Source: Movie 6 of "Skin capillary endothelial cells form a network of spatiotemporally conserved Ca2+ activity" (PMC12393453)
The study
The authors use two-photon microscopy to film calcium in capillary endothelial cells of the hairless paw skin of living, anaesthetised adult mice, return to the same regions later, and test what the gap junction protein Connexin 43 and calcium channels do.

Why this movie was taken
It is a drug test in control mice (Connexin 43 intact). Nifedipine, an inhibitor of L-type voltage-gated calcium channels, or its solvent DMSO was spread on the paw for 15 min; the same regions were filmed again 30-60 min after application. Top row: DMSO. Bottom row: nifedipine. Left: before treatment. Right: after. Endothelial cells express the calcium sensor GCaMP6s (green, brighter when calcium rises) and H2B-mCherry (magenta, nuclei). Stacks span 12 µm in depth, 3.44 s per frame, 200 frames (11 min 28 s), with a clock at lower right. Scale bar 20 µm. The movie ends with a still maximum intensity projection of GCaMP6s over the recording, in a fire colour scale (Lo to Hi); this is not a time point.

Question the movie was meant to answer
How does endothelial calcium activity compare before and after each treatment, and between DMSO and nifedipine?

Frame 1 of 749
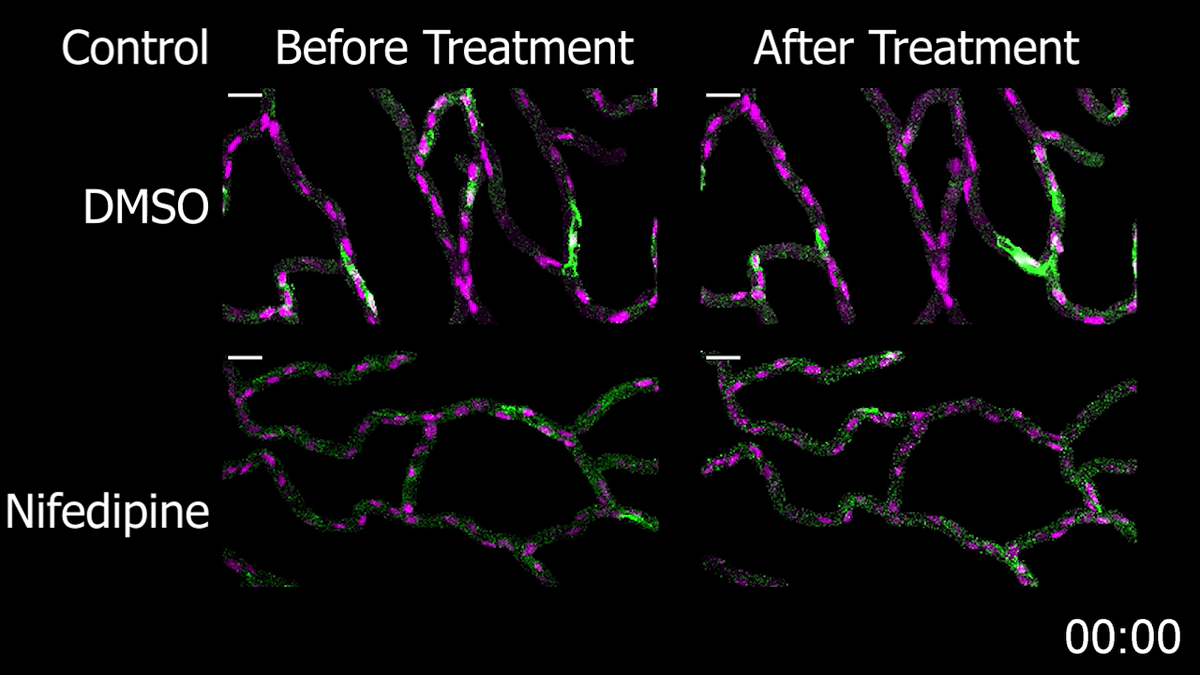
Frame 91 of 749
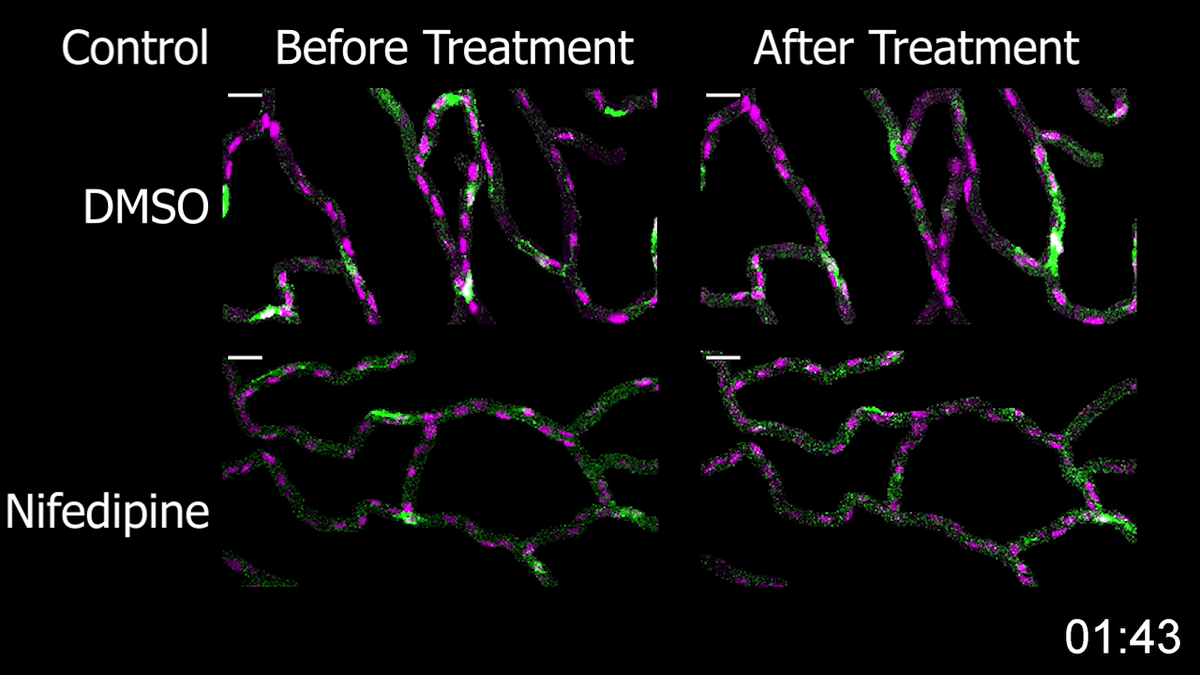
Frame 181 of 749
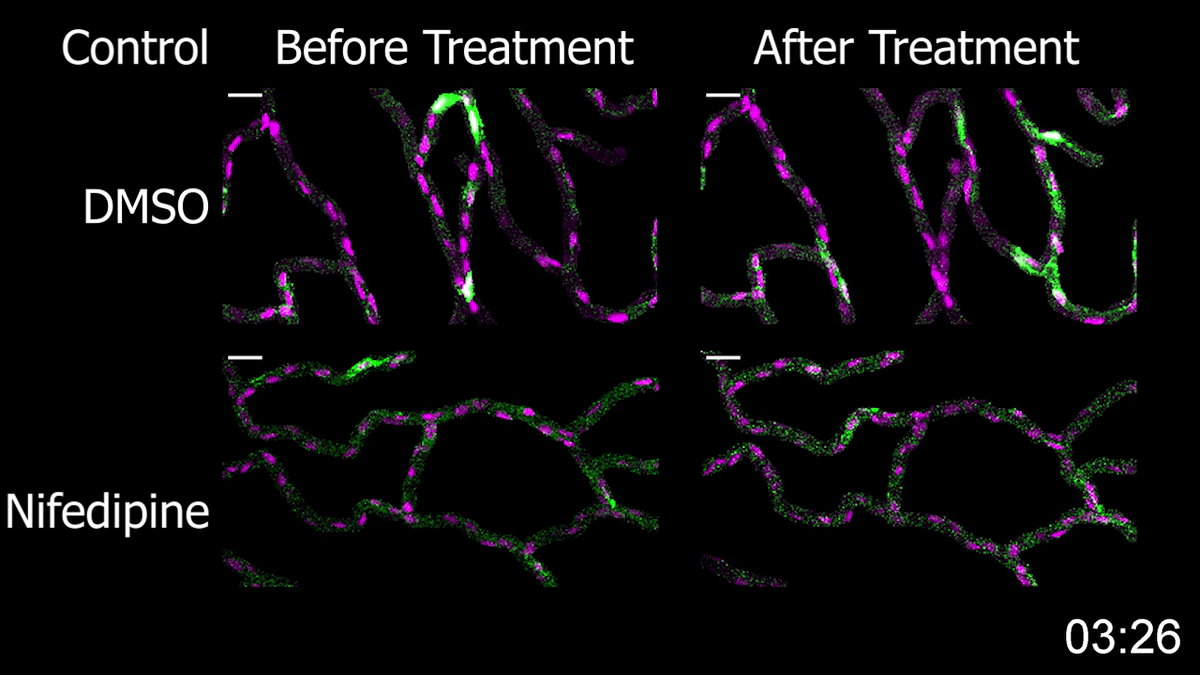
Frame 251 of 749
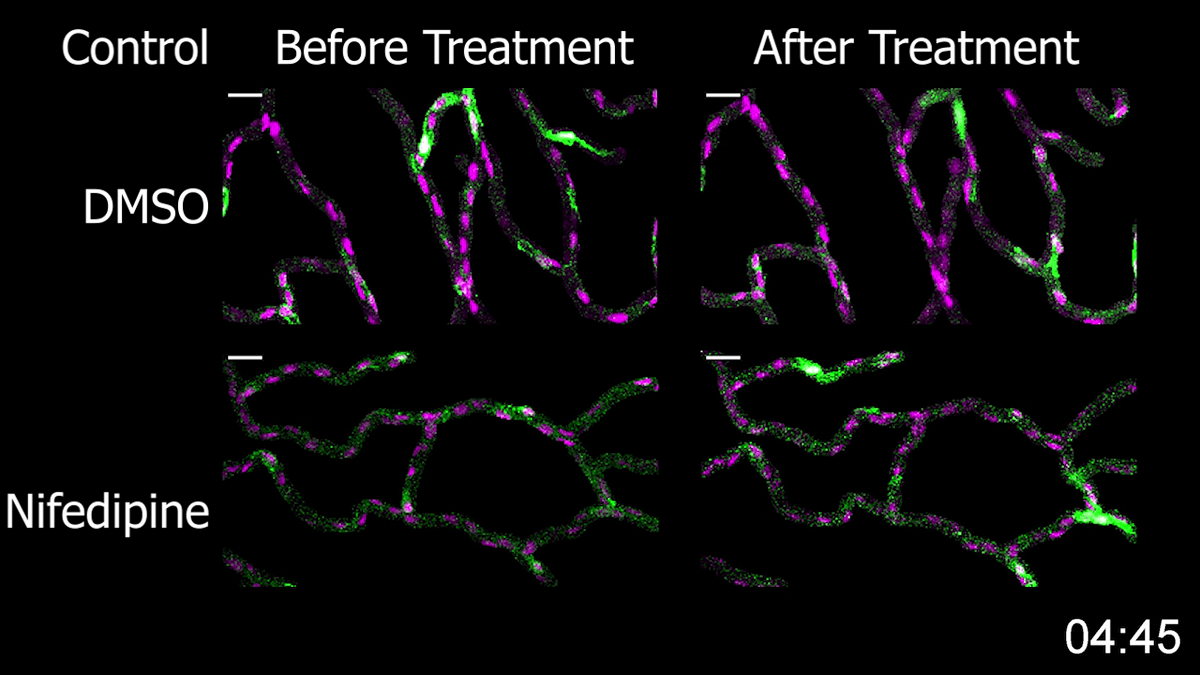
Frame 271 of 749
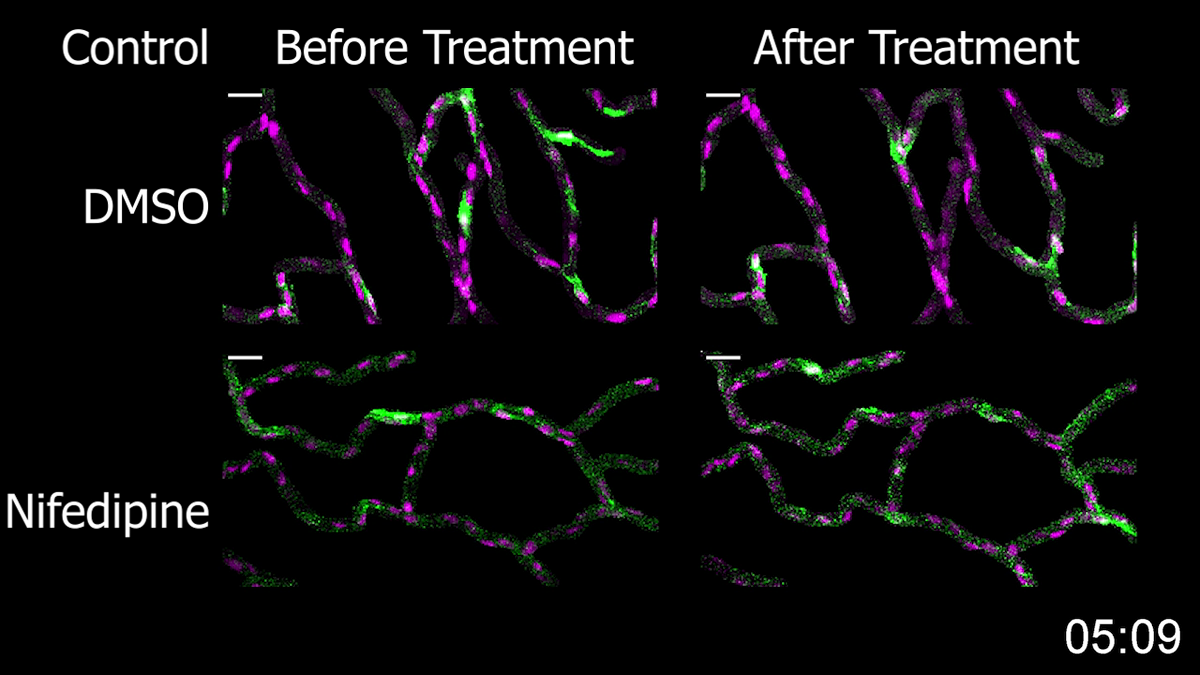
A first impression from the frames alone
One capillary endothelial cell cycles through long plateaus about every 3 min. The notes treat these plateaus as separate events, but in order they look quasi-periodic. The limb cell is high at 0:00-0:50, about 3:26-4:18, 6:14 to about 7:30 and 9:31 to about 10:53, with clear drops between. The two measurable onset-to-onset gaps are about 2:50 and 3:15, and each plateau lasts roughly 50-80 s. Before DMSO the matching cell has late onsets near 5:19, 8:08 and 10:39, with gaps of about 2:50 and 2:30. A slow store-refilling cycle could set this pace, as could slow flow or vasomotion acting on a responsive cell. Few cycles are available, and weaker partial rises occur between them, so chance is possible.

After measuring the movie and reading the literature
One capillary cell's repeated calcium plateaus; rhythm unproven
One capillary lining cell in a living mouse's paw switched its calcium high four times in eleven minutes, for one to two minutes each time, but four episodes are too few to tell a steady rhythm from chance or a simple recovery time.

Capillary endothelial cells in resting mouse paw skin flash with calcium, usually for seconds. The first reader noticed one cell that stays bright for a minute or more, and suggested it does so about every three minutes. The tests that would settle this, a longer recording, simultaneous flow imaging and store blockade, cannot be run here, and the pooled timing test I could run mostly went against a general rhythm.

The plateaus themselves are real. Isolating the cell by its own correlated pixels gives a clean two-level trace. After DMSO it is on from the start to about 1:05, then from 3:33, 6:08 and 9:31, for about 65 to 124 s each. The two measurable gaps are about 155 and 203 s. Movement is at most 1.2 pixels and barely follows the signal, and saturation clips only the height. Neighbours follow it little after DMSO (r -0.20 to 0.22), although one rises near the last onset.

Whether this is a rhythm is a different question. The autocorrelation peak, 0.52 at 200 s, is the third highest of 541 segments across six movies. It is the only one of 247 control segments to reach 0.5; the other two are Cx43cKO traces in Movie 7. Random gaps between plateaus of this length give such a peak in about 1% of simulations, 6% if the cell needs 40 s to recover and 29% with 70 s. Gap variability this low appears in a quarter of purely random simulations. The cell was chosen for looking regular, so none of these is decisive. Before DMSO the cell had three large plateaus about 160 s apart, but also smaller, irregular events that reduce the autocorrelation to 0.29 and raise interval variability to about 0.5. Some of those events began together with neighbours.

Across 68-118 plateau segments, timing was more regular than chance at one of three thresholds. The 5-10 control segments were more suggestive (P 0.014, 0.082, 0.025), but 3-4 of them come from the panels that raised the question.

I commit to a cell that switches stochastically between long active and resting states, possibly with a recovery period. A slow oscillator stays at about one in five: eleven minutes cannot separate the two. Cause and mechanism, including store refilling, are untested. A flow drive is unlikely, since the paper found no link between calcium events and flow in controls.

The paper already reports repeated events with durations up to about 134 s and shows irregular rasters; I found no interval analysis in the parts read. Endothelial calcium oscillations in living vessels are known in zebrafish sprouts and rat lung. What remains new is only a possible spacing in one cell.

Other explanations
1. Genuine slow intrinsic oscillator in this cell, about 20%. For: 0.52 is typical of simulated oscillators with 15% gap jitter (38% exceed it, median 0.49); spacing of large events is similar in both sessions; two Cx43cKO traces look alike; control plateau subset CV 0.24-0.38 against a null of 0.46-0.52, P 0.014, 0.082 and 0.025 at three thresholds. Against: that subset has only 5-10 segments, 3-4 of them from the DMSO panels that raised the question; 1 of 247 control segments reaches 0.5; irregular events before DMSO (0.29). ER refilling as its pace-maker is untested.
2. Stochastic firing with a recovery period: contained within the best explanation.
3. Relay or shared input from neighbours, about 8%. For: before DMSO the 5:25 and 8:05 events start with neighbours (r 0.37-0.49), and after DMSO one adjacent cell also rises close to the 9:31 onset. Against: after DMSO overall r is only -0.20 to 0.22.
4. Slow flow or vasomotion, about 5%. Against: neighbours and distant panel do not follow after DMSO; the paper finds no link between flow and calcium events in controls. Flow was not imaged here.
5. DMSO or time under anaesthesia making the cell more regular, about 4%. For: the autocorrelation rises from 0.29 to 0.52 and the base level from 12 to 43 grey levels. Against: large events at similar spacing precede it; one cell, no untreated comparison.
6. Drift, focus, bleaching or repeated frames, about 1%.

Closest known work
Nearest: PMC12393453 (opened; source): same cells, repeated events and long-duration outliers; what is left as new is only the possible 2.5-3.5 min spacing in one cell, unproven. PMC13320711 (opened by keyword only; PNAS version): same study.
PMC4720519 (opened, passages; zebrafish): repetitive single-cell endothelial calcium oscillations in vivo, in sprouting cells, VEGFR-dependent, faster spikes (rise to peak 5.6-18.7 s). Differs in species, stage and event shape.
PMC3651233 (opened, passages; perfused rat lung): calcium oscillations in capillaries and venules, LPS-raised amplitude blocked by an IP3-receptor inhibitor. Differs in tissue; sampled every 10 s; amplitude rather than period.
PMC10441279 and PMC4873241 (abstract openings only, not opened): brain capillary IP3R signals; histamine-evoked oscillations in cultured endothelial networks.
Six searches of titles and abstracts found no paper on about 3-min plateau cycles in unstimulated adult skin capillary cells; that is a limited search.

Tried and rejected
Frame duplication or splicing: only the regular threefold repeat. Motion: shifts too small. Panel-wide driver: r -0.02 after, but 0.23 before DMSO. Periodic plateau cells as a general rule: significant at 1 of 3 threshold pairs; Cx43cKO alone P 0.065, 0.758 and 0.441. Segments may split one cell into several, so these P values are optimistic. Positive control: simulated oscillators with 15% jitter pass the 0.52 mark only 38% of the time, so failure to prove rhythm is not proof of randomness. M7 traces in checks include a jump at the final point (fade to projection); the last two points were dropped in a check. By file list, media-5 should be Movie 1 and was not opened (five-movie limit), so one untreated control movie is unchecked.

